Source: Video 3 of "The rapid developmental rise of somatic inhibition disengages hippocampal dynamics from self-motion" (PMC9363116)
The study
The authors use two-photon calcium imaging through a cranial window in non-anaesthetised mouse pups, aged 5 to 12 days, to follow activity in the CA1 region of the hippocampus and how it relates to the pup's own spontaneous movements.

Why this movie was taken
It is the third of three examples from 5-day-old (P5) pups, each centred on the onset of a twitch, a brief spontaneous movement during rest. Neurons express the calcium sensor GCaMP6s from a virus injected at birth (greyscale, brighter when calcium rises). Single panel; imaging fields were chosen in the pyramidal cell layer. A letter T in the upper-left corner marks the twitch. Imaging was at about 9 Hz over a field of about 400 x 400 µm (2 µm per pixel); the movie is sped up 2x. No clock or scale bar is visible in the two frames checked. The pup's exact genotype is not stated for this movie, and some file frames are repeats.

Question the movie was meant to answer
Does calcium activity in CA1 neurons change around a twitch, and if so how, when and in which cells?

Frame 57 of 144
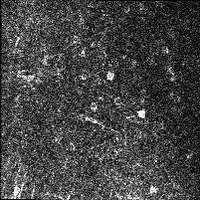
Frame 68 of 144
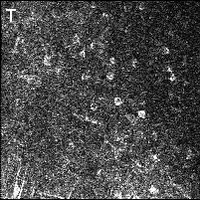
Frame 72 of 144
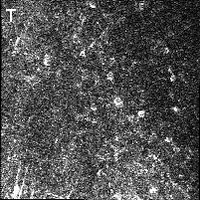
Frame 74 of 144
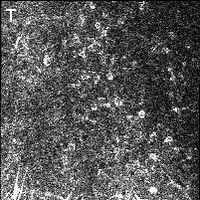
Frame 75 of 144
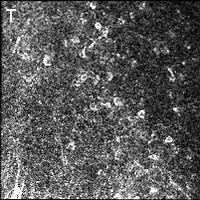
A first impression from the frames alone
A process active for seconds before the twitch ends where the multipolar soma later fires. Seen: the elongated process is visible at frames 19 and 41, sharp at frames 53 to 68, and runs down and right. Its upper left end lies at almost the same place where the multipolar soma jumps in brightness at frames 81 to 82, and that soma then shows processes at both ends. The notes treat the two as separate structures. Inference: they may be one neuron whose neurite carried raised calcium for one to two seconds or more while its soma stayed dim, before the soma fired late in the twitch event. Established: immature neurons can have local dendritic calcium signals from synaptic input, NMDA receptors or stores without somatic spiking. Such a signal could mark or prime a cell for later recruitment. A separate passing neurite at the same spot is the main alternative.

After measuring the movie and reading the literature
Bright fibre beside a later-firing cell probably unrelated
In a newborn mouse hippocampus, a thin nerve-cell branch glows for about a second before a twitch, right beside a cell that lights up later, but the part of the branch nearest that cell does not brighten when the cell fires, so the two probably belong to different neurons.

What cannot be settled comes first: no z-stack exists, and there is one process, one soma and one twitch. Ownership of the process is untested, and so is any effect of it on the cell.

The first reader asked whether a neurite that glows before a twitch belongs to the multipolar cell that fires late. What was seen is there. The process gains 60 grey levels at frames 51-68 against 5.9 ± 5.4 for random placements, with drift at most 0.1 pixel. It stops 2-4 µm from the soma rim. The soma stays dim throughout and jumps between frames 79 and 81.

The available test is whether the process fills when the soma fires. Two of three of the soma's own dendrites rise over the whole window (40 to 111; 19 to 58); the third rises only briefly. Of four process segments, the nearest falls (63 to 30, p=0.005), two do not change clearly (60 to 73; -5 to -4) and one rises (11 to 29, p=0.027). The last is against my reading. However, firing that spread from this soma would reach the nearest segment first, and that one shows no added signal relative to its quiet level (30 against 36). Overlap with other cells lit by the twitch is the simpler account (inference). The nearest segment's fall may be the end of its own transient, which had not clearly finished when the soma fired (60 ± 16, two frames). So the useful fact is absence of a rise, not suppression. A depth shift is unlikely: 3 of 3 control cells show no step.

I looked for another owner. One of 112 structures, a cell 100 µm away, follows the process at r = 0.90. Time-shifted traces already reach a median best match of 0.79, and an earlier event is not shared. The owner is unknown.

In 0 of 2 other P5 twitch movies did I see such a process, by eye.

The paper does not report it in the passages and figures opened. It replaces masks containing processes with soma regions and plots populations; its author response images show population activity climbing before twitches. The nearest paper opened, PMC9762703, names overlap of somata and neurites in developing CA1 as a source of false events. Decoupled dendritic calcium is known in cortex. Nothing is left as new.

I conclude that two neurons probably overlap in projection (about 0.85). A dendrite that failed to fill when its soma fired keeps about 0.07. "Artefact" refers to the apparent link, not to the process's signal, which is genuine.

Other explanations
1. Same neuron, local dendritic signal before somatic firing (first reader): about 0.08. For: contiguity, quiet soma, proximal signal not clearly ended when the soma fires, small late distal rise. Against: no rise in the adjoining segment at soma firing.
2. The process is an input to the multipolar cell (axon or dendrite of another cell in contact): a subset of the best explanation; one event cannot test it. The proximal signal was decaying, not rising, at soma onset.
3. The process belongs to the cell at (141,112): weak. r = 0.90, the only 1 of 112 structures above 0.8, but shifting the process trace in time gives a best match with median 0.79, and 1 of 38 shifts reaches 0.90 (shifts are not independent). No path joins them and the 8-15 event is not shared.
4. Display, motion or depth artefact for the process signal: about 0.02. Drift at most 0.1 px, gain above null, no step in 3 of 3 control cells.

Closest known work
Nearest: PMC9762703 (passages read), two-photon imaging of developing CA1, which says overlap of signals from neighbouring somata and/or neurites is non-negligible and gives false positives. Same: tissue, method and hazard. Differs: concerns soma event detection. Left as new: nothing beyond one illustration.
PMC6664352 (passages read): review; dendritic and somatic calcium are not always coupled in vivo. Same: the principle behind the first reader's idea. Differs: layer 5 cortex in the passages read.
PMC11239177 (passages read): synaptic calcium events in visual cortex dendrites at P8-13 with somatic patch clamp. Differs: cortex, single synaptic sites, owner known.
PMC13475495 and PMC6974354: opening of abstract only, dendrite-soma coupling in CA3 and layer 5; not opened.

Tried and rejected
Statements of my first report now corrected: that the process was back to its earlier level before the soma fired (true of mid and distal parts, not shown for the proximal part: 60 ± 16 against 36 ± 5); that the process dims when the soma fires (only the proximal part falls; distal rises); that the down-left dendrite fills (brief only). The first local ring for the proximal segment (48, 15, 7) could include the soma's down-right dendrite and exaggerated the fall; the clean ring gives 60, 31, 29. The match to the (141,112) cell looked striking until tested by time shifts.
Whole-period correlations were set aside because event times dominate; for 81-144 the mid segment correlates with the soma at 0.58, the proximal at 0.15 and the distal at 0.21. The cell at (125,141), towards which the far end points, peaks at 42-45, before the process (r = 0.41): not a match. A random point lies within 6.5 px of a recruited peak 9% of the time: nearness is uncommon but not remarkable.

